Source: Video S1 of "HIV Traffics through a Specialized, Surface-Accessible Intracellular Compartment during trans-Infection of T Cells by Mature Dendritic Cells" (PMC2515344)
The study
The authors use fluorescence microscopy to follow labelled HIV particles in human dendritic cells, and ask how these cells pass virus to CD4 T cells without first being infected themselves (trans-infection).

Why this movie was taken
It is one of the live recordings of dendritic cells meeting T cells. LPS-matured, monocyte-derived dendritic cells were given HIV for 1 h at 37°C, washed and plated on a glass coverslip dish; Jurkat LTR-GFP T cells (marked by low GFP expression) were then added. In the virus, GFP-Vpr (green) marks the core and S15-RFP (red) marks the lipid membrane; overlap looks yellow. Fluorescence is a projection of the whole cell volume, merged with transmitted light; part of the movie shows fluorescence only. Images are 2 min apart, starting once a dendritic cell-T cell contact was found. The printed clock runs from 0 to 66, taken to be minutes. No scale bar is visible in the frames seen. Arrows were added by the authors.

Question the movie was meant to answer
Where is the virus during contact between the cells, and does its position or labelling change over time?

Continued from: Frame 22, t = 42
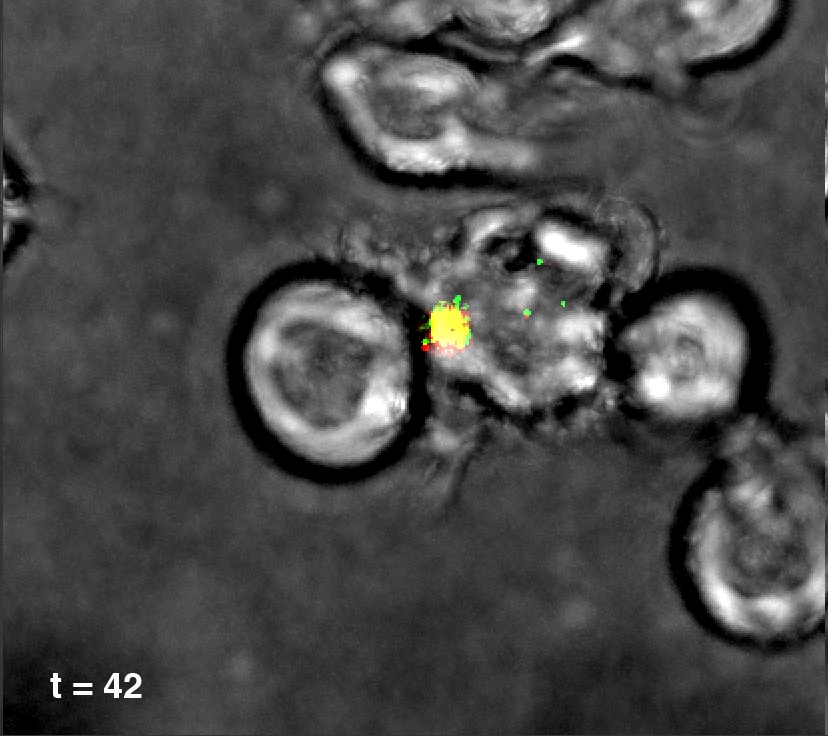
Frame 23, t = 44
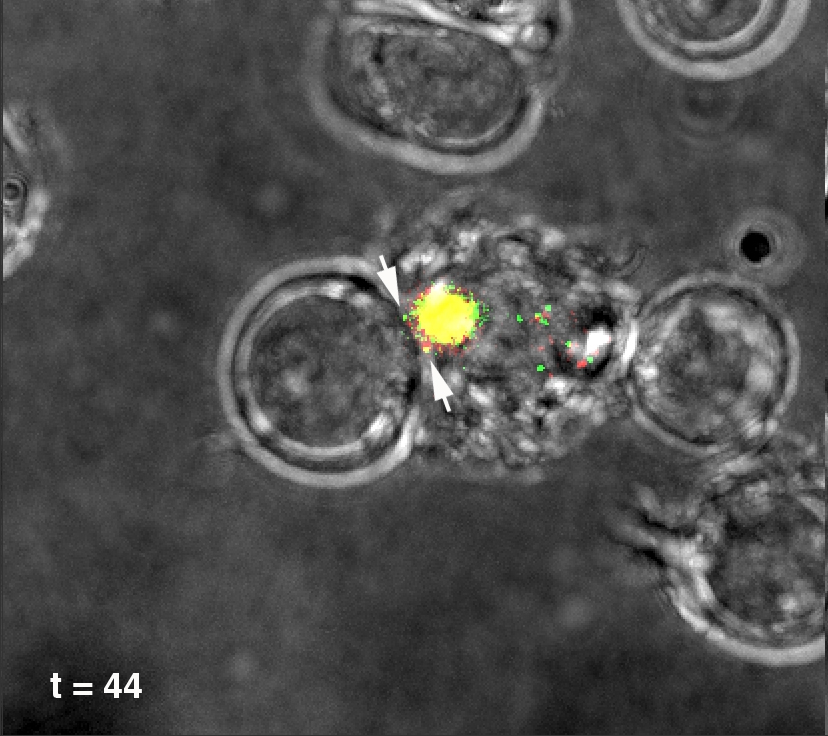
The virus-bearing cell sits between two round cells, its surface covered in folds and ruffles, and still keeps its HIV store at the original neighbour's border. Dense actin-supported folds fit a mature dendritic cell and strengthen that assignment, while both round cells look like lymphocytes. A focus shift changes the edges of every cell, so some of the new texture, and the apparent loss of the curved veil, may not be remodelling.

The store looks about twice as large as 2 min earlier but stays double-labelled. Most particles therefore probably keep core and membrane together; better focus or spreading of the compartment explains the size better than new virus within 2 min. My earlier readings of size deserve equal caution.

The authors' arrows mark the store's contact-facing edge, where a Vpr-rich speck with only weak S15-RFP and a more evenly double-labelled speck lie at the neighbour's margin. They could be particles leaving for the neighbour, but neither is clearly inside it. Vpr and S15-RFP specks also reappear in the body toward the opposite cell, mostly unmatched, without entering that cell.

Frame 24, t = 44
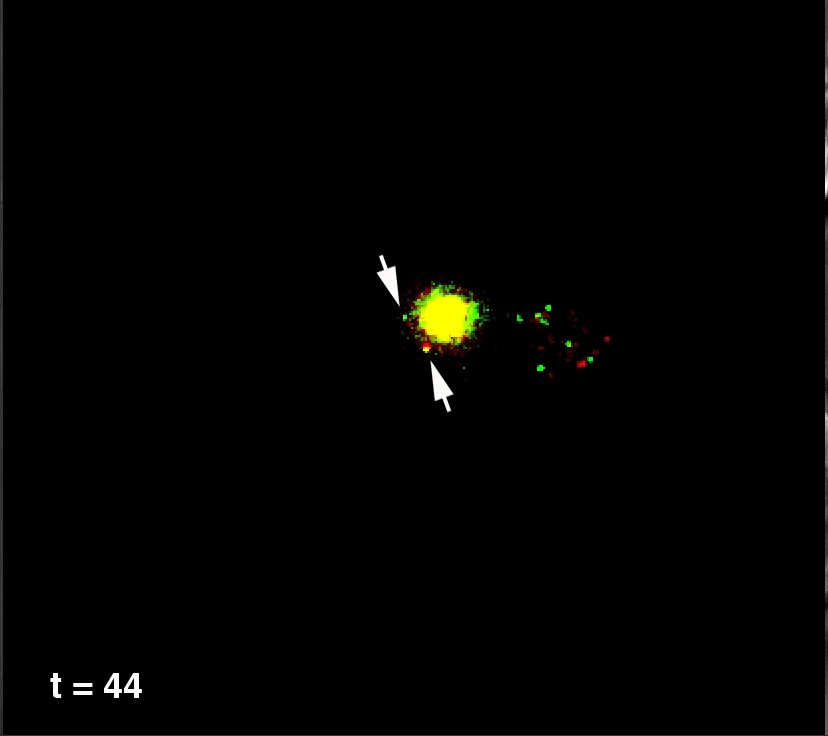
The cells have not changed: this is the same moment with transmitted light removed, so only the virus labels can be compared. The HIV store remains one dense mass in which GFP-Vpr and S15-RFP overlap, but its core is saturated on display and could hide single particles lacking one label.

At the contact-facing edge, the upper arrowed speck is rich in Vpr but keeps S15-RFP at roughly half or less of the Vpr display signal, so it is not yet a bare core. The lower one, which I called double-labelled, is S15-RFP on the store's side with overlap beyond it. It could be an intact particle moving between exposures, or two particles side by side. Neither shows fusion from a single time point.

The S15-RFP specks in the virus-bearing cell's body are mostly dim and unmatched to Vpr, fitting autofluorescence or shed membrane better than intact virus.

No virus signal appears over the neighbour's interior. Its expected low GFP is also invisible, although the same kind of T cell shines clearly in a companion recording. The display could therefore hide dim particles too, and this absence argues only against substantial transfer so far.

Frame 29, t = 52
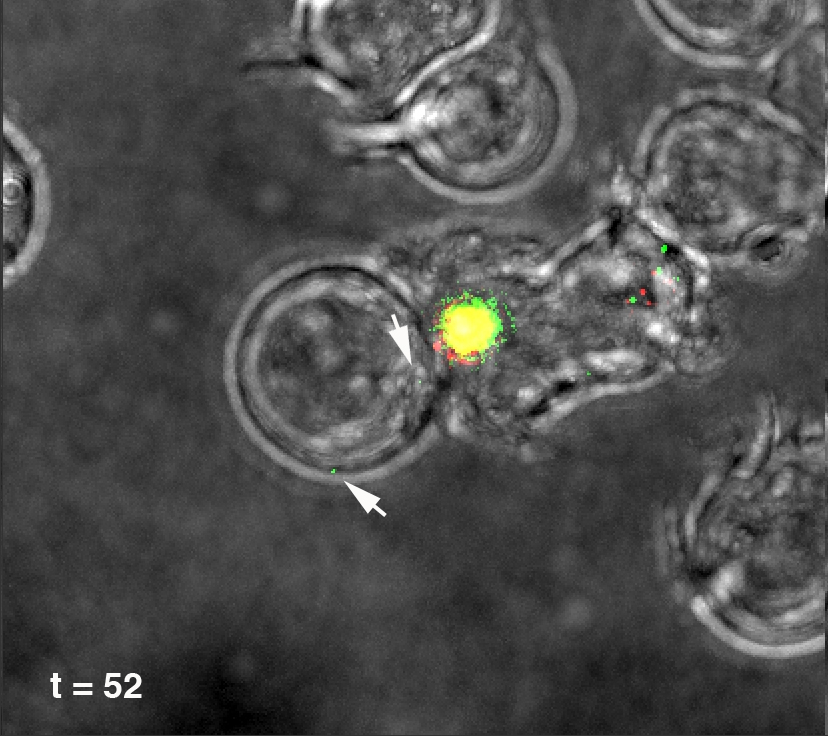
HIV cores probably leave the contact and reach the neighbour, the first good sign of transfer here. By t = 46 the upper arrowed speck has lost its weak S15-RFP and stands clear of the store, as fusion could produce, though it had little S15-RFP to lose. At the lower arrow a double-labelled speck still lies against a bright S15-RFP speck. By t = 48 the double-labelled speck is no longer seen, S15-RFP remains at the contact, and a Vpr-only speck lies about 0.4 cell widths away, over where the neighbour had been at t = 44. It reaches that cell's lower rim in shrinking steps by t = 52. If it is one particle, it lost its membrane label within 2 min, but no frame catches the two labels parting, and two particles would look similar.

The upper speck is back against the store at t = 48. Vpr-only specks then lie near where the neighbour's upper rim should be (t = 50) and just inside the contact (t = 52), jumps of about 0.3 and 0.6 cell widths that make identity uncertain. Projection cannot separate cytoplasm from cell surface, and the rim position of the lower speck would also fit a particle carried along the surface.

Most of the store stays double-labelled as the virus-bearing cell stretches toward the opposite cell, carrying its mostly single-labelled specks away. Its S15-RFP weakens slightly against Vpr, so bleaching could make dim particles look Vpr-only, although bright S15-RFP specks persist at the contact.

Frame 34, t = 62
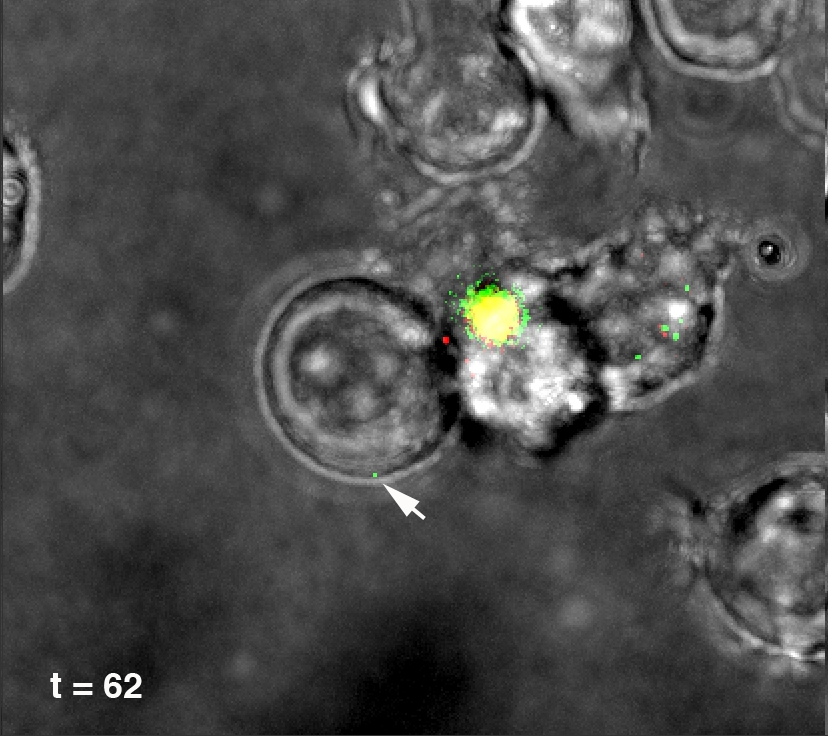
A third cell probably crawls across the virus-bearing cell and wedges into its contact with the neighbour. An elongated, tailed cell reaches the far side at t = 54. A thick refractile body then lies over that side (t = 56), over the HIV store (t = 58) and against the neighbour (t = 60). This ordered path fits a motile T cell, though a contracting lobe is possible.

The store shifts about a third of a cell width from the neighbour at t = 60, then largely returns, still double-labelled. S15-RFP specks stay near the contact, as expected for membrane label left by fusion, but shed membrane would look alike.

The upper Vpr-only speck is lost after t = 54. The lower one lies at or just inside the neighbour's rim, except at t = 60, when it lies well inside the outline on the side toward the contact, about two-thirds of the way from centre to edge. It is back at the rim by t = 62, if it is one particle, and its Vpr signal does not fade. Transfer remains plausible, but these swings fit travel over the surface or beneath the membrane as well as movement through the cytoplasm.

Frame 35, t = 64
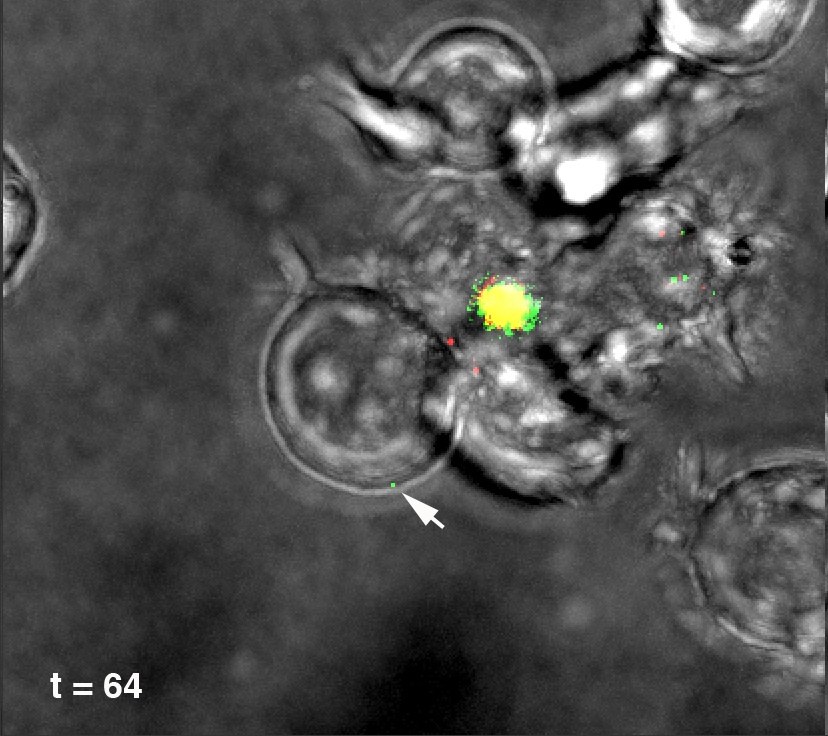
The virus-bearing cell flattens into a broad sheet and keeps the HIV store within it, as the probable T cell that had wedged into the contact slides downward. That cell leaves the store and rounds up, still overlapping the neighbour, so the store had no lasting attachment to it. Spiky projections and a thinner body suggest that the virus-bearing cell's contraction has given way to actin-driven spreading. Another thick cell now presses on the sheet from above.

The store stays double-labelled, but its Vpr-rich fringe has switched sides since t = 62, as turning of an unevenly packed store or movement between exposures would produce.

Two S15-RFP specks hold their places at the contact as the wedging cell moves away, so they probably belong to membrane of the original pair. The arrowed Vpr-only speck shifts with the neighbour and slightly along its lower rim. This supports attachment to that cell, but still cannot separate a core beneath the membrane from a particle on the surface.

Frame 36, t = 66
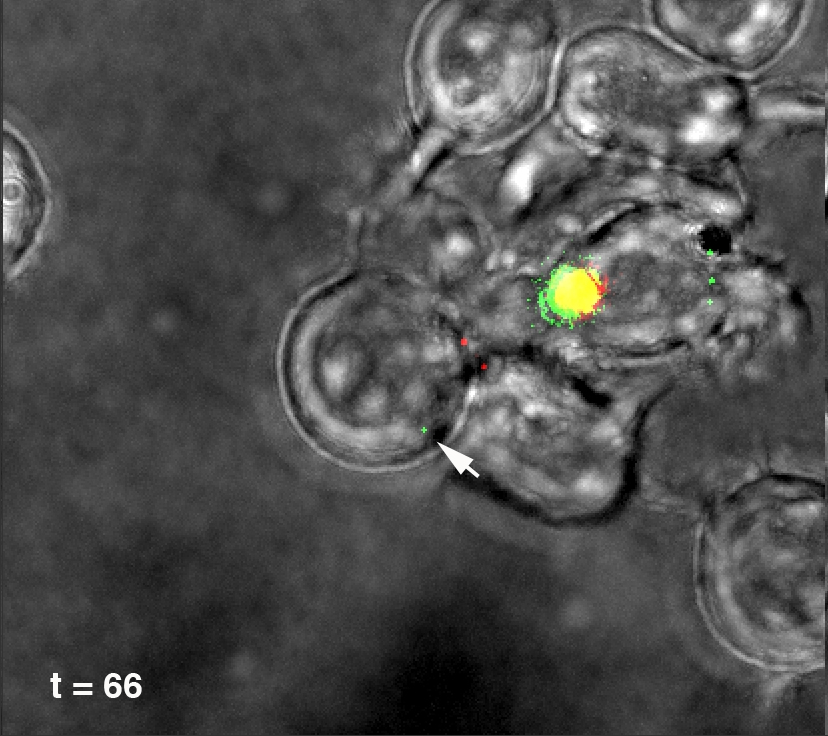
The virus-bearing cell draws its HIV store away from the original neighbour as its flat sheet gathers into a thicker, oval body, probably through cortical contraction. The store shifts about 0.3 of a cell width and sits at that body's neighbour-facing end, still double-labelled, so most captured virus remains with the presumed dendritic cell. Its Vpr-rich fringe changes sides again, which turning of the store or movement between exposures explains better than fusion. The thick cell above lifts off, and the probable T cell below stays against the neighbour.

The two S15-RFP specks stay at the neighbour's margin rather than following the store, so they are probably tied to the neighbour or the contact membrane. The arrowed Vpr-only speck moves inward from the rim, further than the neighbour itself shifts, so it is not fixed in place. It lay at least as far inside at t = 48 and 60 and came back to the rim, so this is no proof of entry; sliding over the surface would look alike in projection.

The speck shows no steady fading on the display since t = 48. In other work, labelled Vpr left fused cores with half-times of about 10 min in other cell lines, with rare longer-lived specks (PMC4625717), so its persistence is a mild point against fusion. The movie ends with transfer of a few particles plausible and fusion possible, but not proven.

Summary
A mature dendritic cell probably holds captured HIV in one compact store and presents it at a contact while its body continually reshapes. In other work, such stores are plasma-membrane invaginations that stay open to the surface (PMC4356592), and virus passes from them to CD4 T cells across infectious synapses (PMC3185725). Here the store starts opposite the contact (t = 0), reaches it by t = 6, and stays near it through most of the movie. Meanwhile the virus-bearing cell retracts (t = 8, 28), contracts and ruffles (t = 18), and spreads (t = 22–24), probably through actin and cortical tension. The round neighbour is probably the Jurkat cell, but its low GFP was never evident on this display. At t = 44–48, a Vpr-rich speck loses its weak S15-RFP, a double-labelled speck disappears from the contact, and a Vpr-only speck appears where the neighbour sits. Another cell probably wedges into the contact at t = 56–62. By t = 66 the store, still double-labelled, has drawn away, leaving two S15-RFP specks at the neighbour's margin and a Vpr-only speck over that cell.

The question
The movie answers this partly. Position is the clearer part: most virus moves to the contact by t = 6, remains near it through many shape changes (t = 18, 36, 44), and lies away from the neighbour at t = 66. The bulk keeps both labels throughout, arguing against mass fusion, although saturation could hide single particles. Its lit area falls by more than half, and S15-RFP, which first extends beyond Vpr, ends weaker than it, so bleaching may contribute to late Vpr-only signal. A few particles may cross: a Vpr-only speck lies about 0.4 cell widths from the last double-labelled speck at t = 48 and overlies the neighbour at t = 52–66. That fits fusion releasing a core, and bright S15-RFP specks persist at the contact. However, no frame shows the labels parting, and Vpr-only specks also occur within the virus-bearing cell. The arrowed speck does not steadily fade over 18 min, although fused cores usually lose labelled Vpr over a similar time in other work (PMC4625717). It swings between rim and interior in projection, so cytoplasm and surface cannot be told apart.

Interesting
First, the store stays at the border while the cell body pulls away (t = 8, 28). Adhesion may anchor a virus-rich extension there; a companion recording shows the same separation beside a GFP-marked T cell, and ICAM-1/LFA-1 holds such pairs together in other work (PMC3640963). I am fairly sure of the decoupling, but not of the anchor. Membrane labelling with fast 3D imaging, and blocking ICAM-1/LFA-1 or actin, would test it.

Second, the store does not turn toward other round cells touching the virus-bearing cell (t = 12, 18, 42). The first contact may set a lasting polarity, or those cells may be unsuitable partners. Confidence is low to moderate from one cell. Labelled CD4-positive and CD4-negative T cells, added in sequence with the centrosome marked, would separate these.

Third, another cell probably enters the contact (t = 56–62), during which the store is briefly displaced by about a third of a cell width. T cells may compete for a synapse, or crowding may disrupt it. Confidence is low to moderate: the path from a tailed cell to a separate rounded one is orderly, but a contracting lobe could look alike. Differently labelled T cells at varied densities, with transfer counted per contact, would test this.

